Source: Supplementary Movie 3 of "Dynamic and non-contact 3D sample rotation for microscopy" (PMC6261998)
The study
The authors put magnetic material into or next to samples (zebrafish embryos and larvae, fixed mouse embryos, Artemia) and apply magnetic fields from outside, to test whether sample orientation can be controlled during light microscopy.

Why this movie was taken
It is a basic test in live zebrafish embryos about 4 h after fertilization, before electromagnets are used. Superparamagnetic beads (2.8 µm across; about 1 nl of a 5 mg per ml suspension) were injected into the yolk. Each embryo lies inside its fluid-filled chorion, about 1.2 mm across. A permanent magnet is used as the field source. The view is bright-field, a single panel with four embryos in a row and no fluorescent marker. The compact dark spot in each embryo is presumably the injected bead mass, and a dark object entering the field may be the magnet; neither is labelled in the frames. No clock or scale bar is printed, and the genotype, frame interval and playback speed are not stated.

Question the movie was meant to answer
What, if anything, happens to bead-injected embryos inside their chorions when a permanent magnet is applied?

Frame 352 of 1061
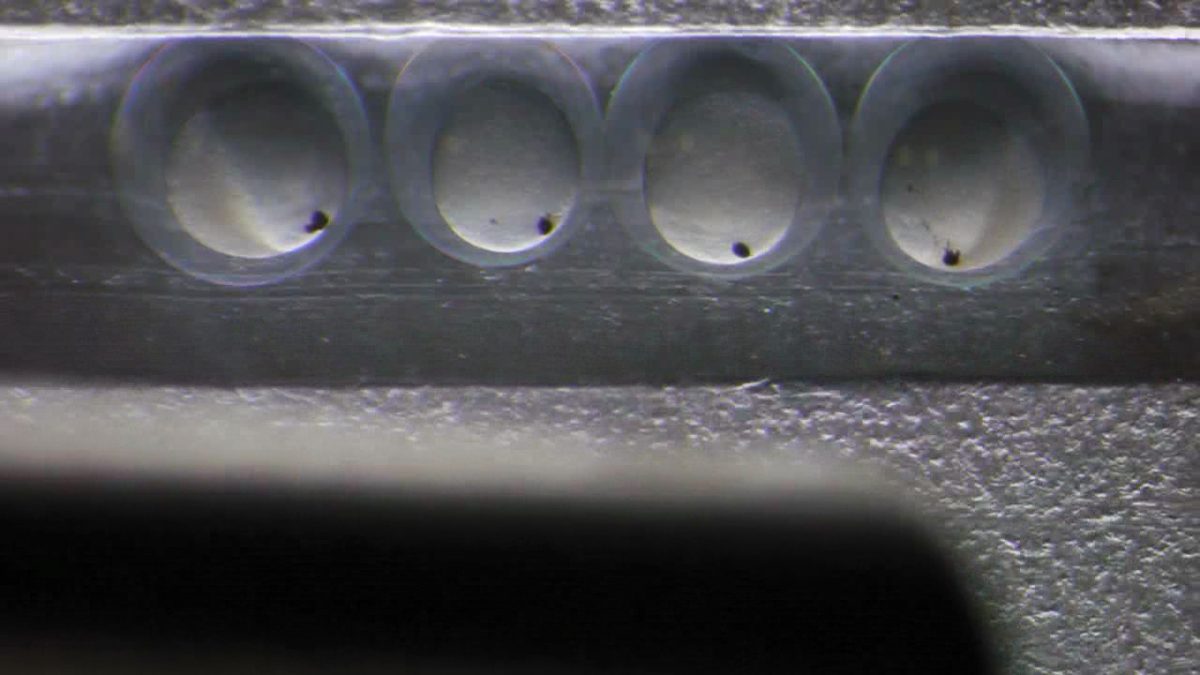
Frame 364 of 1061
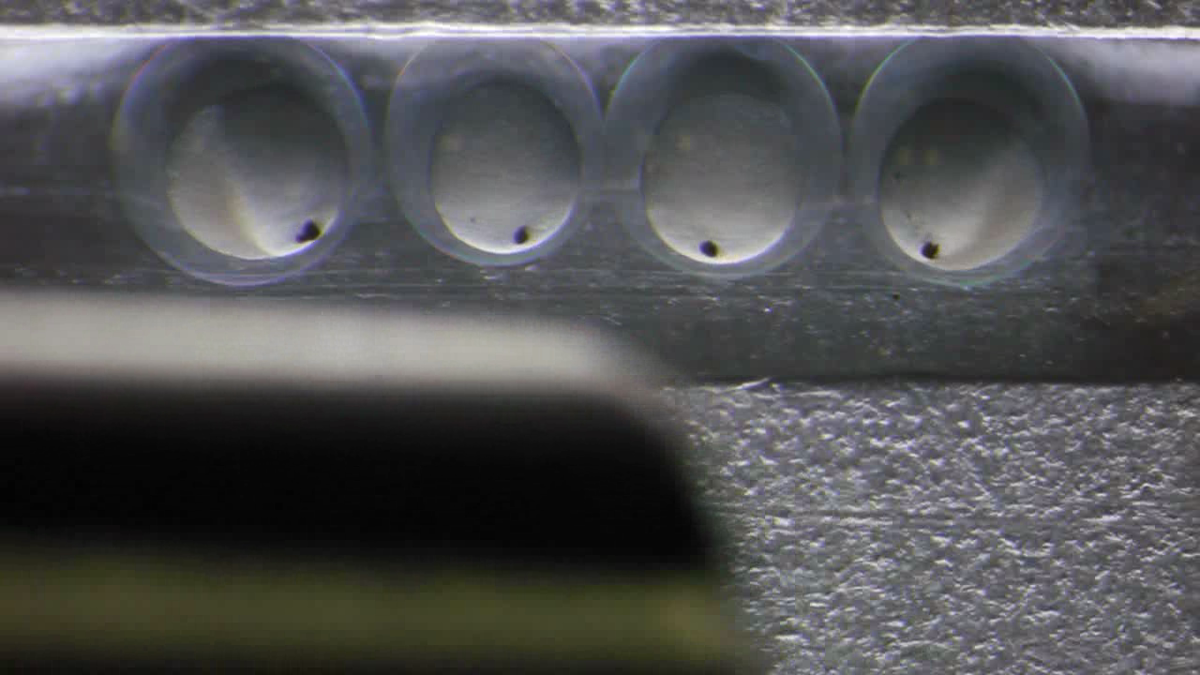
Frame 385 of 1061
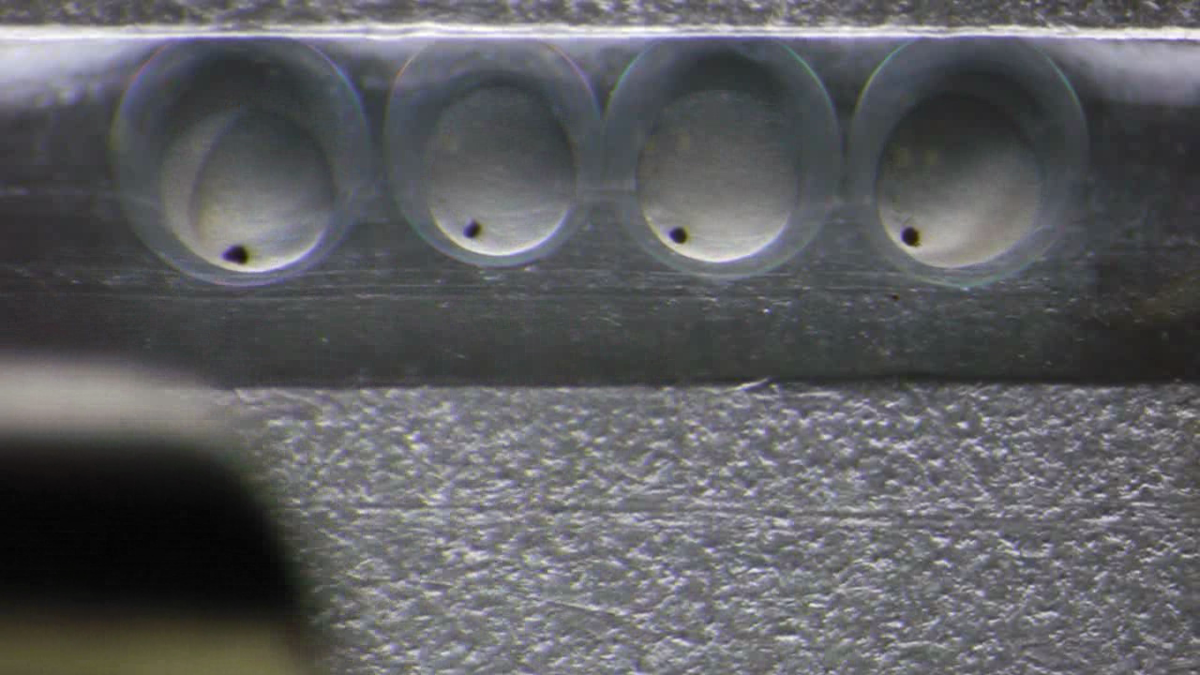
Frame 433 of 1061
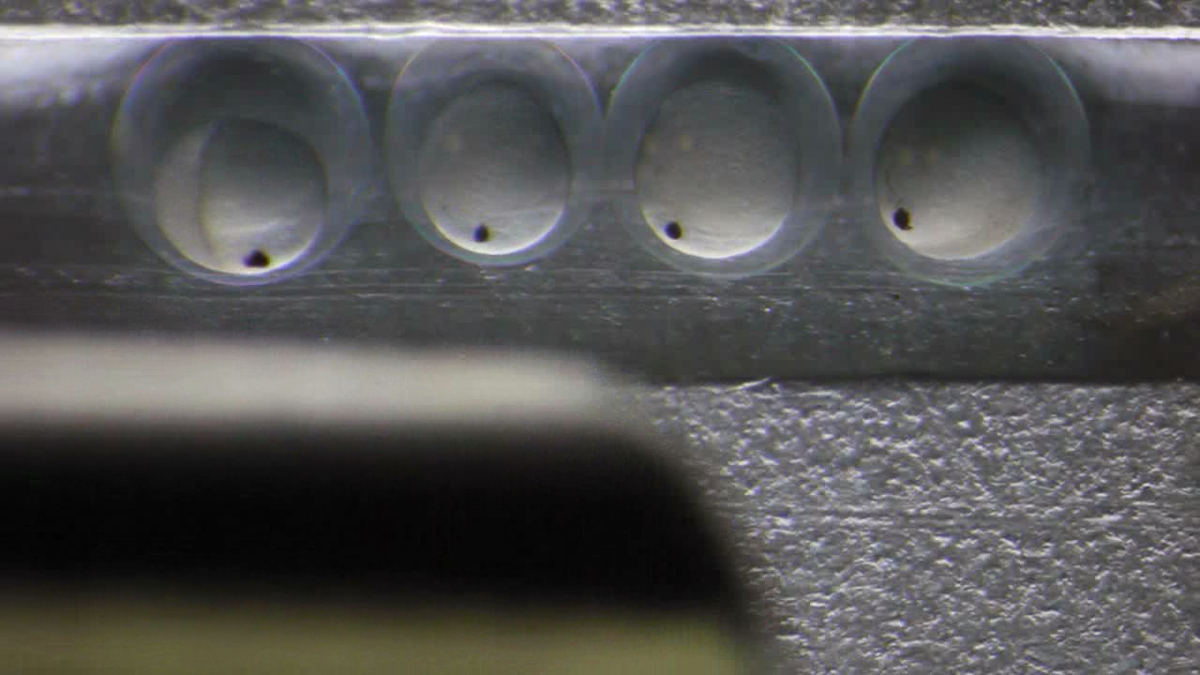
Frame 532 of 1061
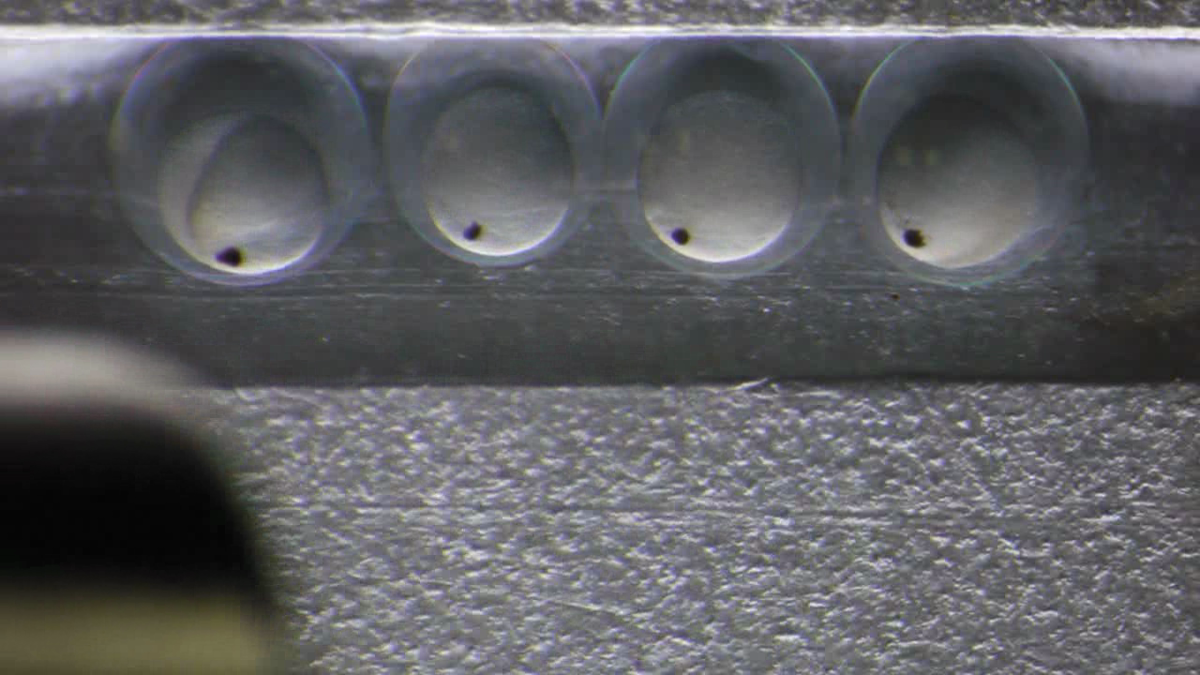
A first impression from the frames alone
The fourth embryo does not return to its earlier posture: repeated back-and-forth driving leaves a net roll about the load. Seen: the load swings between similar positions each cycle, but the dark dot moves step by step to the body margin and the pale band spreads, fades and does not reappear (compare 333, 485, 616, 787, 908 and 999). Established: a pull on one point fixes where that point faces and leaves roll about the line through it free. Inference: the cyclic drive accumulates roll. This could be geometric (a closed path of the load direction that has an out-of-plane part can give net rotation), a drag asymmetry near the chorion wall, or slow gravitational settling about the free axis. A steady, drive-dependent roll could be a way to steer the second axis with a single bead mass.

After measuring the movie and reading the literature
Magnet-swung fish embryo slowly rolls about its beads
When a magnet repeatedly swings four bead-loaded zebrafish embryos inside their shells, one embryo clearly and a second one probably also turns a little further each cycle about the line through its bead clump, while a third does not; the cause cannot be told from this single film.

What cannot be tested comes first. No film reverses or stops the sweep, turns the chamber relative to gravity or gives a second view, so the cause of the effect below is untested.

A bead clump in the yolk lets a magnet choose which point of the embryo faces it, but may leave the embryo free to roll about the line through that point. The first reader saw embryo 4 fail to return to its earlier posture. That is correct. The load comes back to nearly the same place on six right-hand sweeps, yet a dark yolk dot drops from 62 to 11 pixels above the load, with a second mark moving alongside it, and the pale cap spreads over the face. Treating the embryo as a sphere, the load-to-dot angle stays between 64 and 59 degrees, so this is mostly rigid roll, not slipping beads. Beyond a path without spin, the roll reaches 54-85 degrees after five cycles, depending on the model.

My first draft said that the roll levels off. Rechecking showed that the tracker had lost the dot at frames 769-783; with the dot recovered the steps are about 13, 14, 13, 7 and 11 degrees, with no clear levelling.

The effect is not general. One of four embryos rolls by a tracked dot. Embryo 1 probably rolls, by 15-20 degrees in the opposite apparent sense, judged by its cap border; a texture test did not confirm it, but that test also missed the roll in embryo 4. Embryo 2 shows little or none. Embryo 3 could not be measured.

Geometric roll from the loop of the load is too small and has the wrong sign in embryo 1. Three causes remain. Settling by weight fits the mirror-image turns and the animal-pole-up rest noted by the authors, but predicts levelling that is not clear. A contact ratchet fits the even steps, but not easily the opposite senses or embryo 2. Stray beads along the trail could act as a second handle, but roll stops while the magnet is held near. Embryo 4 gains in one half of the cycle and embryo 1 in the other, which no simple account explains.

The paper's Fig. 1 shows two stills of this film and Supp. Fig. 5 single pulls along the bead path; neither addresses roll. The underlying limit is known in robotics (PMC10657469). What is new is a measured, stepwise roll in one embryo: pictures at matched bead positions need not show the same side.

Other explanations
1. Contact or drag ratchet at the chorion (about 32%). For: nearly even steps per cycle, little roll in the hold, and back-and-forth hysteresis in embryo 1. Against: cycles differ little in length (112-158 frames between right turns), so per-cycle and per-time gain cannot be separated; opposite senses in embryos 1 and 4 and no roll in embryo 2 need different wall contacts.
2. Secondary beads giving the magnet a second handle (about 20%). For: specks form a trail from load to dot; the roll brings both closer to the magnet and the trail level with the load (17.6 to -1.1 px); embryo 2's dot is already level and does not roll. Against: no roll in the hold near the magnet; that the specks are beads is not shown.
3. Geometric roll from a closed load path (about 3%). Prediction for embryo 4 is +5.5 to -5.5 deg per cycle, total near zero; embryo 1's predicted sign is opposite to what it does.
4. Load slip or a changing body shape (about 4%). Against: load-dot angle 63, 64, 63, 62, 61, 59 deg. The small fall is in the direction slip would allow, but lies near the limb.
5. Lighting or projection only (about 3%). Against: dot, trail and cap move together; embryo 2 under the same lamp does not.

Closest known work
Nearest opened paper: PMC10657469 (opened, passages). Same: it states that no torque acts about a permanent magnet's moment axis, so only two orientation degrees of freedom are controlled, and that single-field control suffers orientation instability under disturbances. Different: a robot in a coil field, not an embryo pulled by a moving magnet. PMC6261998 (opened; source): same embryos and settling; does not track roll. PMC12895231 (abstract opening only): weak anisotropy lets superparamagnetic beads align with a field; single-molecule work. PMC6952408 (abstract opening only): image-guided sample rotation. What is left as new: a measured stepwise roll in one live embryo (probably two) at matched bead positions. Searches; none of the returned entries describes it.

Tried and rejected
Withdrawn: levelling off in embryo 4, and the roll values for frames 769-783 (tracker on the margin; checks corrected by 34, 38, 39). The rising image match between late cycles is not used as evidence of saturation: the cap and dot are leaving the view, so fewer features remain. Embryo 1's right-turn image match (first step 0.68) is also not used, since its load itself moved from (319,221) to (303,244). Spherical texture matching: gave near-zero shifts in embryo 1 (against its roll) and embryo 2, weak or mixed shifts in embryo 3, but also only -1 deg for an embryo 4 step seen to be larger, so it fails its positive control and is inconclusive. Its embryo 1 result still counts as a non-confirmation. First outline fit locked to the chorion, replaced, still poor for embryo 1. Geometric roll rejected. Movies 4-6 checked, no repeated cycle.

